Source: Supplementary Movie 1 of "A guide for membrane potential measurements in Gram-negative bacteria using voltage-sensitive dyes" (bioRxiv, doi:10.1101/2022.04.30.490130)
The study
The authors test how the voltage-sensitive dye DiSC3(5) can be used to measure membrane potential in the Gram-negative bacteria Escherichia coli and Salmonella enterica, by fluorescence microscopy and plate-reader fluorometry, and which conditions confound the readout.

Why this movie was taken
To test the dye in long time-lapse imaging. Wild-type E. coli (MG1655) are on an agarose pad of M9 medium with strongly reduced glucose and casamino acids, containing 2.5 µM DiSC3(5), at 30°C. No antibiotic is added. Left panel: phase contrast. Right panel: DiSC3(5) fluorescence (far-red, Cy5 filter set), shown in grey. The cationic dye accumulates in cells with a polarised membrane, so in microscopy a brighter cell generally means higher membrane potential; overlapping cell layers can also add to the signal. Widefield images were taken every 10 min; the caption states a period of 17 h. The clock at top left reads hours:minutes (17:10 in the last frame). Scale bar 10 µm. The file opens with a text card, not data.

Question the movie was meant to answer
Can DiSC3(5) fluorescence be followed over many hours in E. coli on this medium, and how, if at all, do growth and dye signal change over time?

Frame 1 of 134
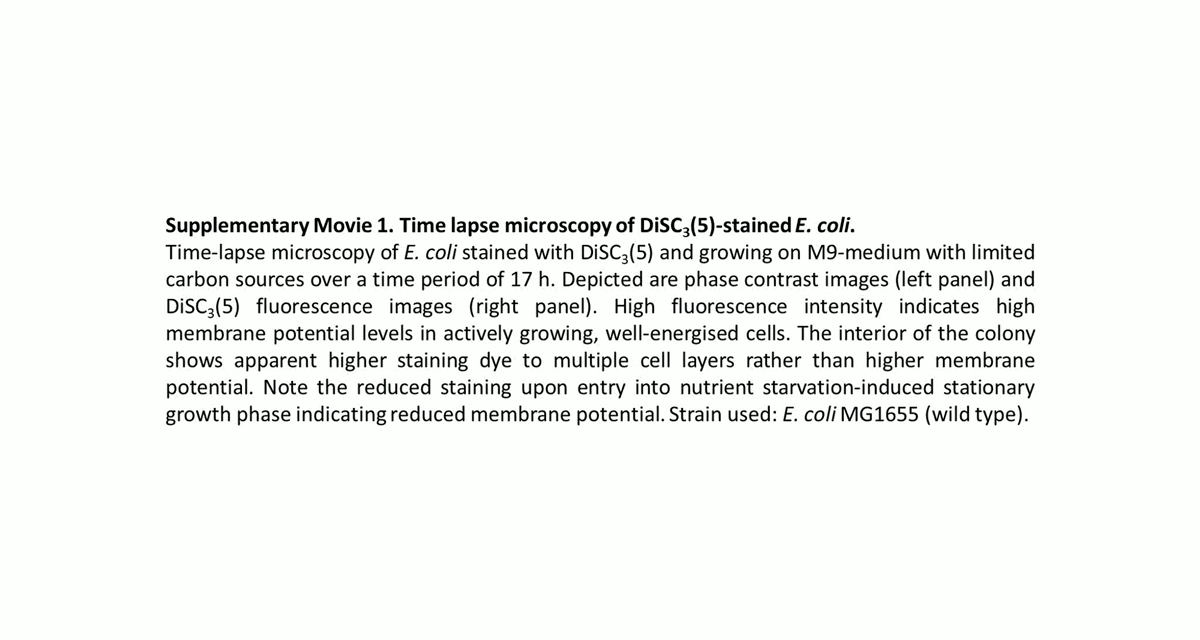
The system is wild-type *E. coli* MG1655 growing on an agarose pad. Each rod has an outer membrane, a thin peptidoglycan wall and an inner membrane across which respiration pumps protons outward, leaving the cytoplasm electrically negative. That potential is part of the proton motive force behind ATP synthesis, nutrient import and efflux. DiSC3(5), a lipophilic cation, is drawn in by the negative interior, so a polarised cell concentrates it. To reach the inner membrane the dye must first cross the outer membrane, and in Gram-negative bacteria that barrier and efflux by pumps such as TolC-dependent systems can limit staining, so brightness is not purely voltage.

With scarce glucose and casamino acids, the cells should respire and divide until their carbon runs short. The experiment asks whether the dye permits sustained growth and whether its signal follows the cells' energy state through that transition. The authors' card says staining falls on entry into stationary phase, and attributes the brighter colony interior to stacked cells; both remain to be checked against the images.

The card shows no cells, so the bacteria's initial growth state and polarisation cannot yet be judged.

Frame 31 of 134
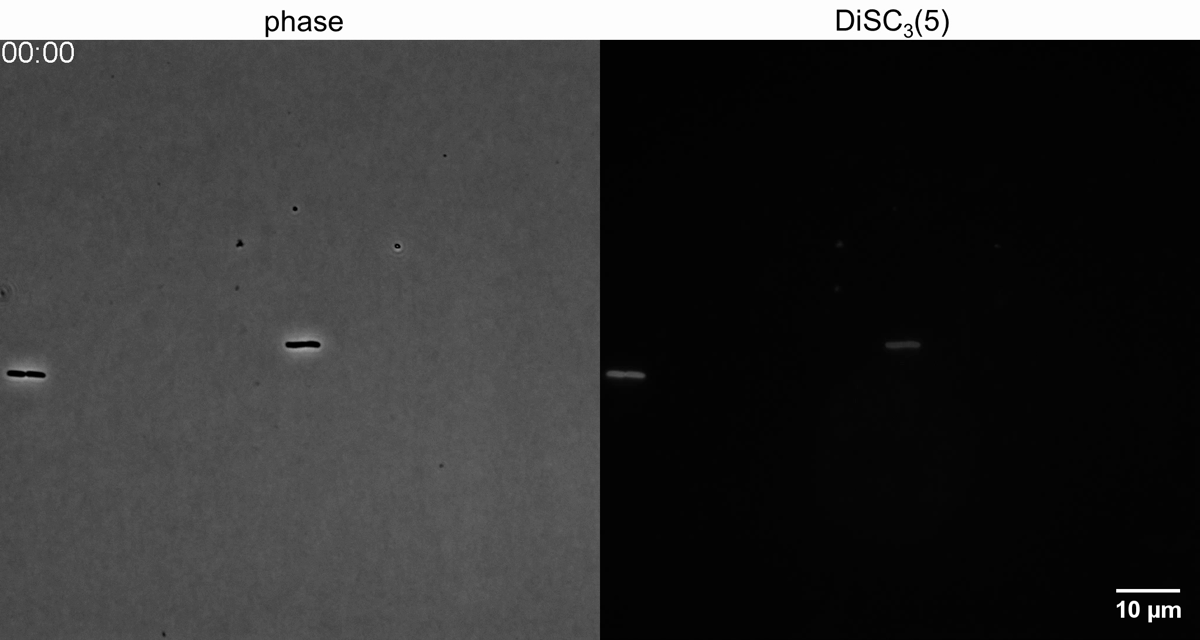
The colony starts from two founder cells, both late in their division cycle. Each rod is about 5.5 to 6 µm long, and the one at the field's edge is pinched at mid-cell, where the divisome (the FtsZ-organised machinery) is probably building the septum between two daughters. The other shows at most a faint notch. This suggests they came onto the pad from active growth, though a single time point cannot show growth.

Both founders have concentrated DiSC3(5) well above the surrounding agarose, consistent with energised inner membranes and with enough dye passing the outer membrane. The pinched cell is brighter than its neighbour. That could mean a higher potential, but different outer-membrane permeability or efflux, or uneven illumination, would do the same, and no depolarised cell is present for calibration. Isolated single rods give a baseline free of overlapping layers, against which later colony brightness can be judged.

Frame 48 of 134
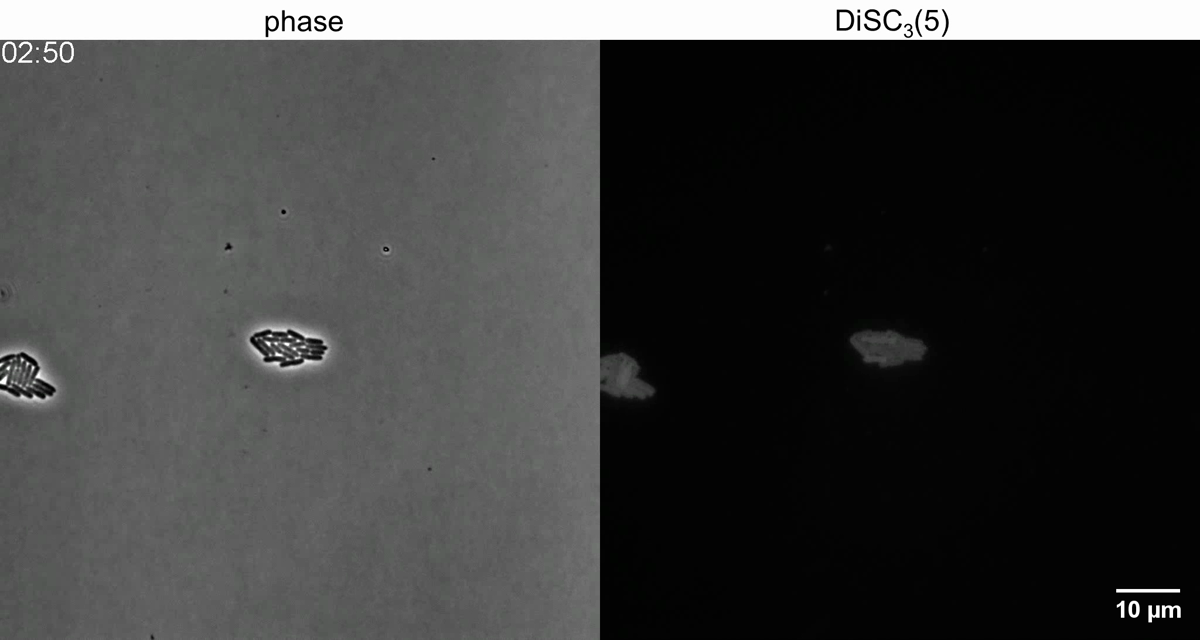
Both founders have resumed steady growth and division, so the cells tolerate 2.5 µM DiSC3(5) while nutrients last. The edge founder had split by 00:10 and the central one by 00:30, confirming that both were close to division. The central founder's descendants cover roughly ten times its area by 02:50, a doubling time of about 50 min with no obvious slowing.

Daughters slide alongside each other after separating, and the edge lineage bends and folds into angled blocks. Elongating rods confined under agarose probably push on neighbours until end-to-end arrangements buckle. Individual outlines remain clear, suggesting mostly a single layer.

The founders' difference in dye disappears almost at once: the central cell gains about 60% in the first 10 min, before it divides, while the edge cell holds level. That cell was probably still loading dye or regaining full polarisation after transfer, so the difference was not a fixed trait. Both lineages then stay similarly stained through about three doublings. Growth alone would dilute the initial dye to roughly one-eighth, so new cells must keep taking it up, consistent with maintained polarisation.

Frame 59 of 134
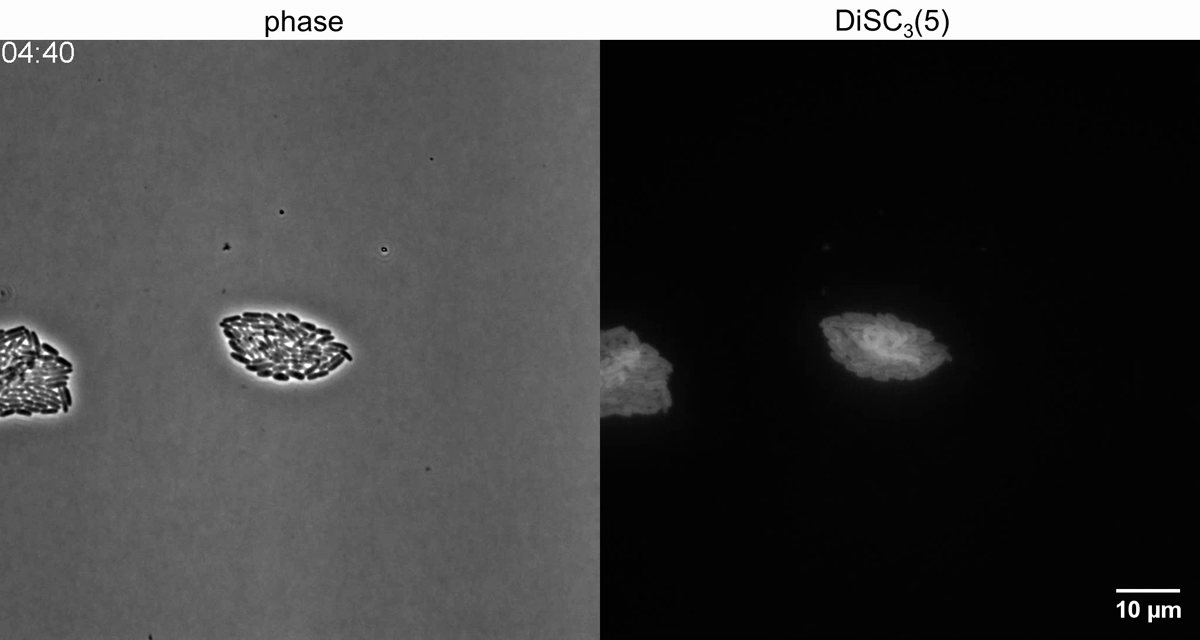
The colonies are still growing, and they now appear to be shifting from one cell layer to two. The central colony's footprint rises about 3.3-fold in 110 min, but not evenly: it doubles in about 55 min until 03:50 and in about 85 min afterwards. A bright DiSC3(5) rod appears inside the central colony around 04:00, just as the spread slows, and by 04:40 the bright region fills the middle with rod-like edges, while a similar patch has formed in the edge colony. In other *E. coli* microcolonies under agarose, area growth drops in this way when a second layer forms near the centre, although total growth continues (PMC4208374), so nutrient limitation is not needed to explain it.

Interior cells are probably squeezed by growing neighbours until some are forced over or under others. Stacked cells add their dye signals, supporting the authors' explanation. Interior hyperpolarisation is not excluded, but the sharp patch borders fit overlap better.

The single-layer rim is the safer readout. It brightens by about a third, most of it before the patch appears. Light from a larger colony may contribute, but somewhat more dye per cell is also possible. Nothing here indicates depolarisation.

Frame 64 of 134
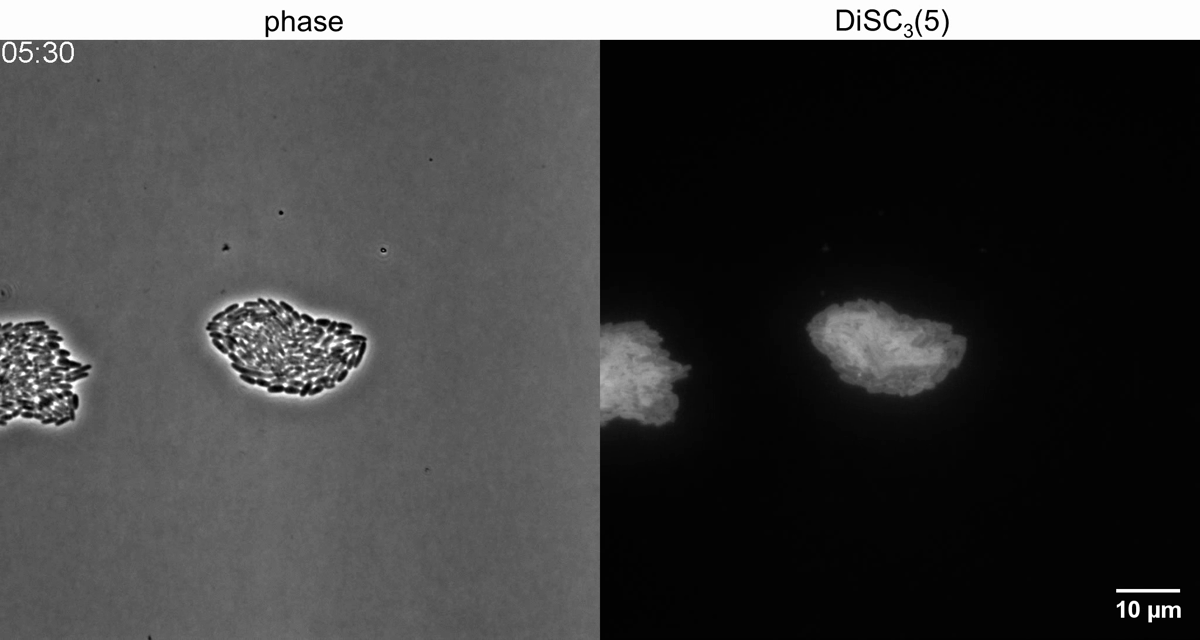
The colonies keep growing while their second layer spreads faster than their outline. The central colony's footprint rises about 1.6 to 1.7-fold in 50 min, close to the earlier apparent doubling time. Meanwhile, the bright DiSC3(5) region expands from a central patch to most of the colony, and nearly all of the visible edge colony. If this region is two cells deep, total biomass has roughly doubled, so growth has probably not slowed as much as footprint suggests, and nutrients probably still suffice.

The bright area advances gradually from the middle with a sharp, rod-edged border, as expected if upper cells divide and slide over their neighbours. A general rise in potential should also brighten the rim, which changes little. In phase contrast, interior cells look pale, but they already did so at 02:50 in an apparently single layer, so this comes largely from the halos of crowded neighbours; their strong dye signal argues against widespread lysis or depolarisation. The central colony's outline also bends, probably because blocks of aligned rods push outward unevenly.

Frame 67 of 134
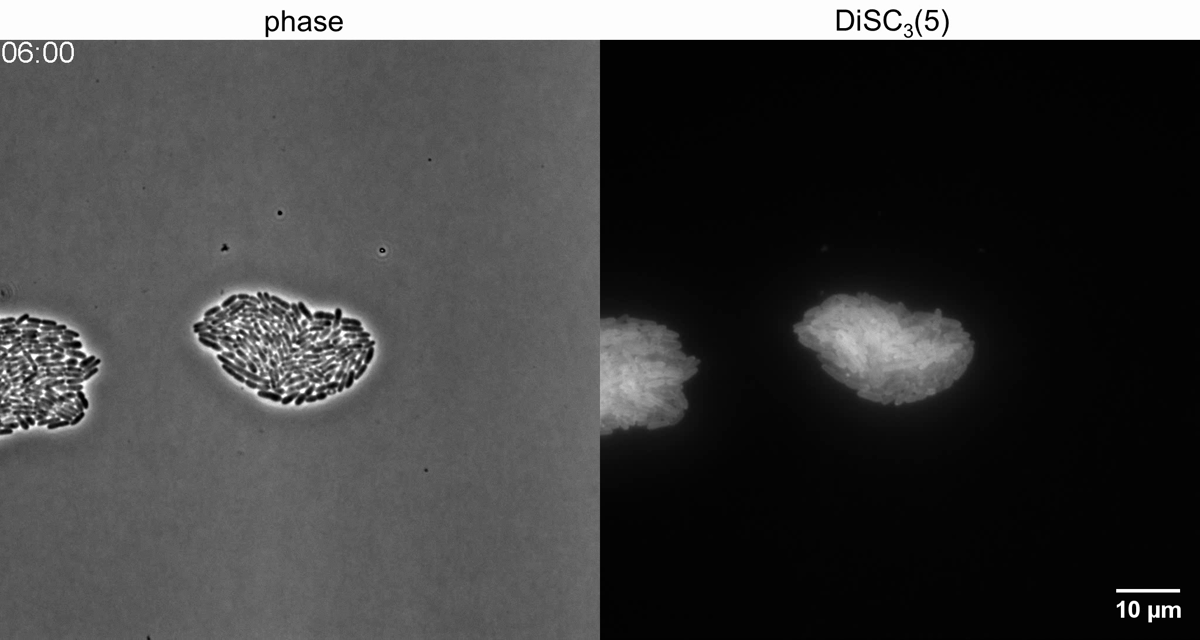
Both colonies are still growing outward while stacking, so the cells remain metabolically active six hours into dye exposure. The central colony's footprint rises about 1.3-fold in 30 min, an apparent doubling time near 75–80 min. That is slightly slower than before, but the estimate is rough over so short an interval and still misses cells added vertically, so it is weak evidence for nutrient limitation.

The DiSC3(5) signal within the central colony now has several levels: a dimmer rim, an intermediate zone and a brighter, irregular band through the upper interior. Rod-shaped borders and criss-crossing cells suggest uneven overlap, perhaps with a third layer starting in places. Brighter streaks in the edge colony fit the same process. Small bright spots among the interior rods could be crossing poles or tilted cells, though local dye accumulation is possible.

Rim cells stay clearly stained, with no sign of a general depolarisation. Interior brightness is now increasingly unreliable as a measure of voltage per cell.

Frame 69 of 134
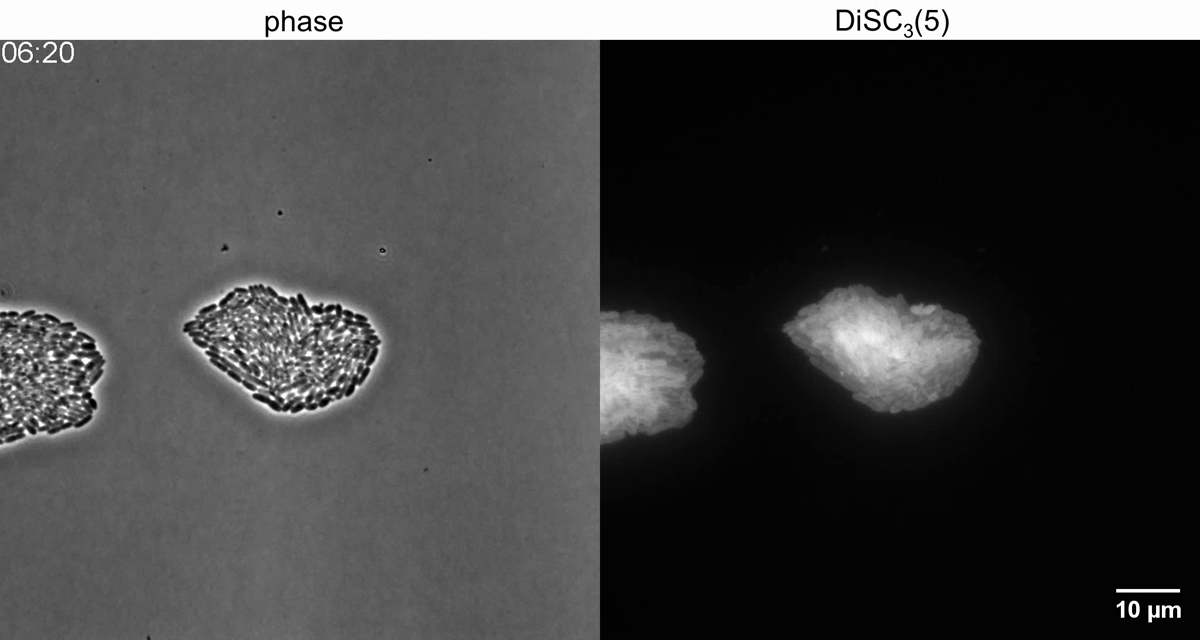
The colonies are adding cells upward as well as outward, and the central one probably now has a third layer. Over 20 min its footprint grows about 1.2-fold, in line with the earlier rate, so there is still no clear slowdown. The irregular interior band of DiSC3(5) signal has condensed by 06:10 into a compact core that persists and broadens by 06:20. Brightness now steps up from rim to intermediate zone to core, as expected if the oldest, most confined cells are squeezed up again. The edge colony's interior brightens in the same way.

A few short, bright rods also appear by 06:10 beside the concave margin, and remain at 06:20. Blocks of growing cells converge there, so local pressure has probably pushed rods over their neighbours, showing that stacking need not start only at the centre. A higher potential in just these cells is possible but less likely.

The surrounding rim changes little, so the core's gain is poor evidence for colony-wide hyperpolarisation.

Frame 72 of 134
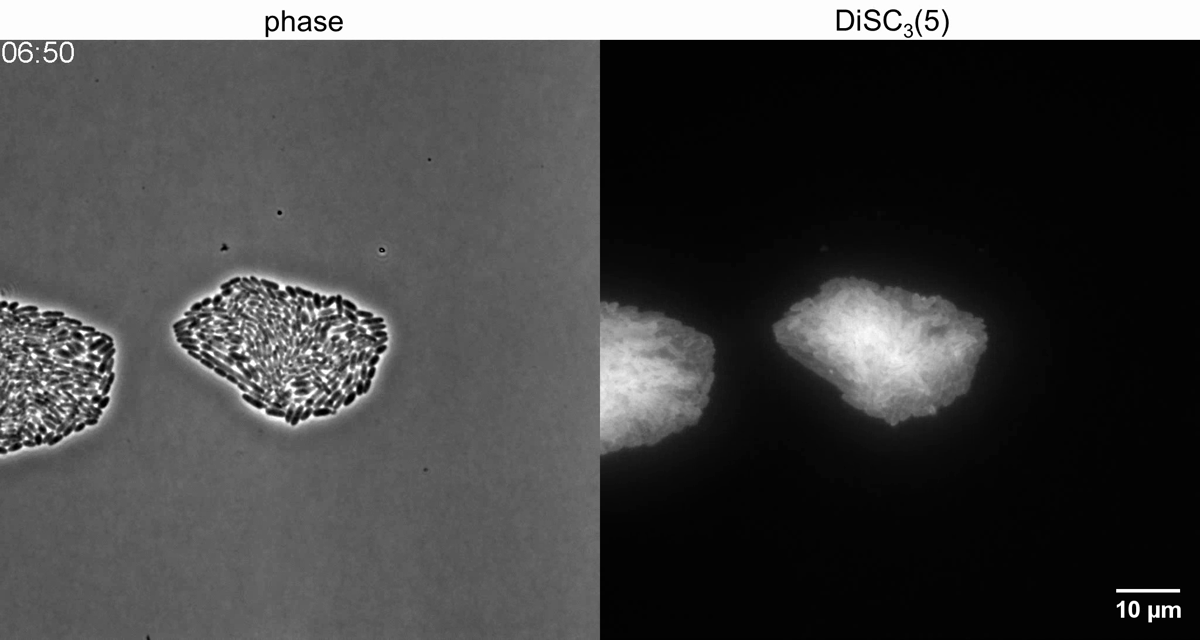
The colonies keep growing, and their margins are smoothing as cells fill the recesses. The central colony's footprint rises about 1.25 to 1.3-fold in 30 min, close to the earlier rate, so nutrients still seem to support growth. Its concave margin becomes nearly straight, and the edge colony's notch also largely closes, probably because elongating rods are pushed into the space with least resistance.

The short bright rods at the concave margin stay distinct through 06:40, then by 06:50 lose much of their contrast as that recess fills. They may have slipped back into a single layer, which would support overlap as the source of their extra DiSC3(5) signal, but a shift in focus or local loss of dye could look similar.

Meanwhile, the central bright core broadens toward the lower and far sides, consistent with upper-layer cells spreading. The thin rim remains stained at about the same level, so there is no sign of general depolarisation.

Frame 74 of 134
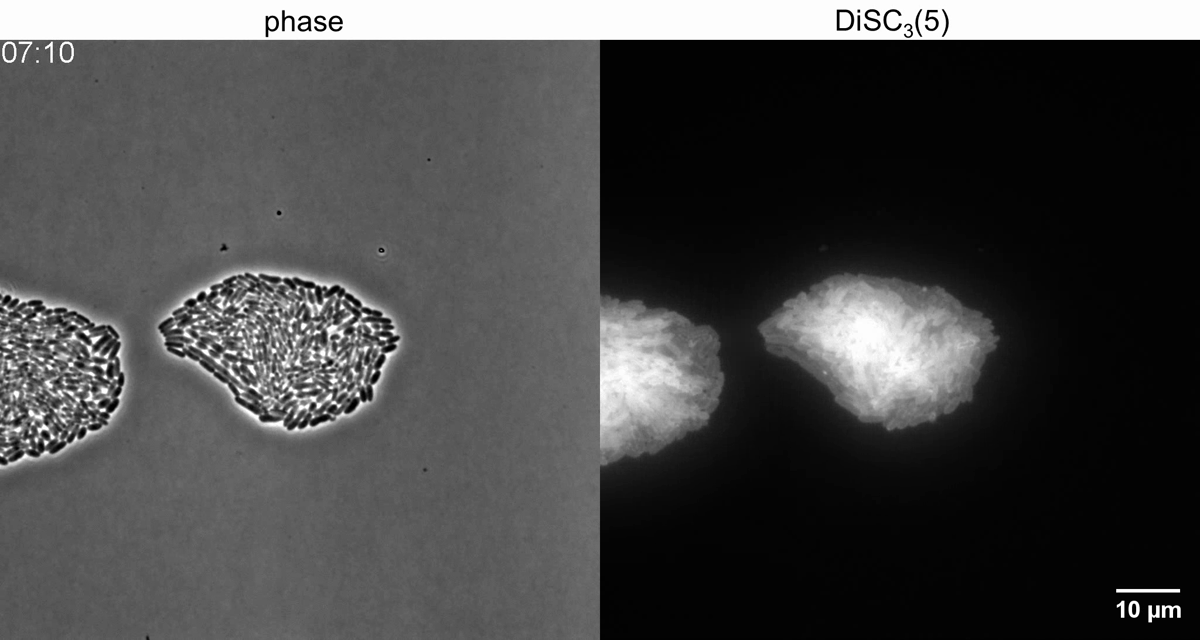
The colonies keep growing and stacking, and the space between them is closing. The central colony's footprint rises about 1.15 to 1.2-fold in 20 min, roughly the earlier rate, while the gap between the nearest cells narrows from about 10 to 6.5 µm. Neither facing edge visibly slows, so any competition for carbon is not yet apparent.

Rods along the flank leading to the central colony's tip lie parallel to the margin. Their elongation probably drives the tip outward, leaving that flank concave; the earlier smoothing was therefore local rather than a lasting trend.

Both interiors brighten further in DiSC3(5), especially in the cores, where the display nears saturation, while the rims change little. This again favours added cell layers over a general rise in potential. At the filled recess, the short bright rods have merged into a dim, rim-like band with one persistent spot. Neighbouring cells remain stained, supporting their return to a single layer over local depolarisation.

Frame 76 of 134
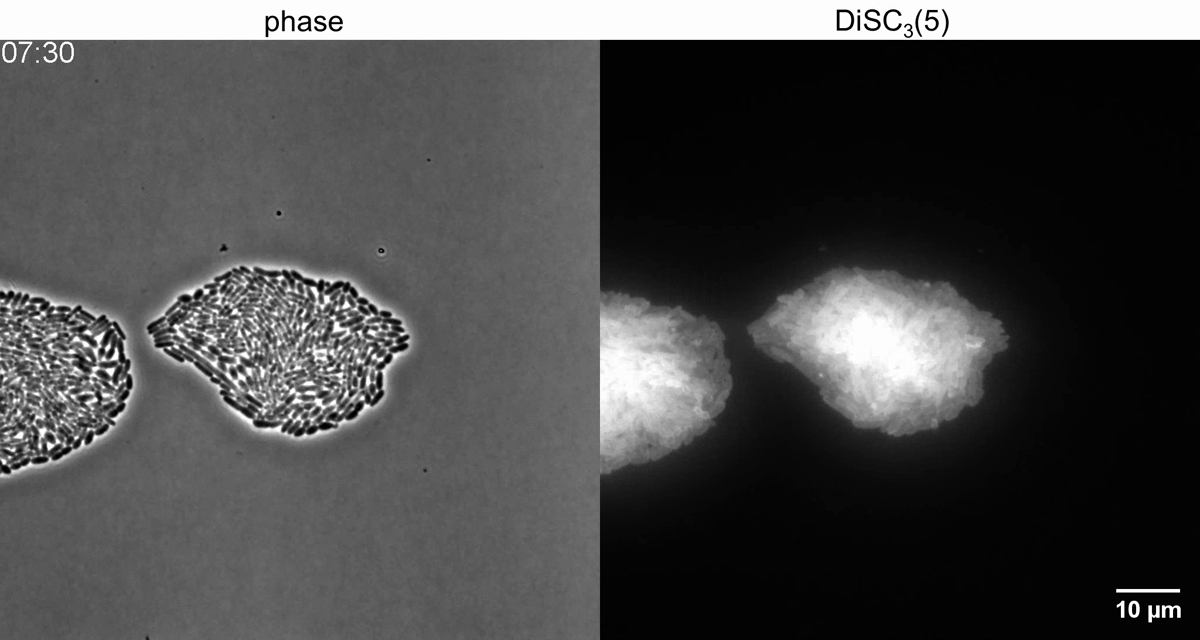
Both colonies keep growing at nearly the same pace, and their facing edges are drawing together. The central colony's footprint rises about 1.15 to 1.2-fold in 20 min, while the gap between the nearest cells shrinks from about 6.5 to 4 µm. Both fronts advance, with no clear slowing, so cells closest to the rival colony still seem to have enough carbon.

The central colony's far end now juts out with a recess on either side, as its near tip does. Blocks of aligned rods probably push outward along their long axes, so growth is uneven around the rim.

The saturated DiSC3(5) core spreads toward the far side, and intermediate brightness reaches closer to the near tip. Short bright rods also stand out close to the margin, at the far end and in the edge colony's disordered zone behind its front. Both patterns suggest that upper-layer cells are spreading and new overlaps are starting near the rim. The remaining thin rim stays similarly stained, giving no sign of general depolarisation.

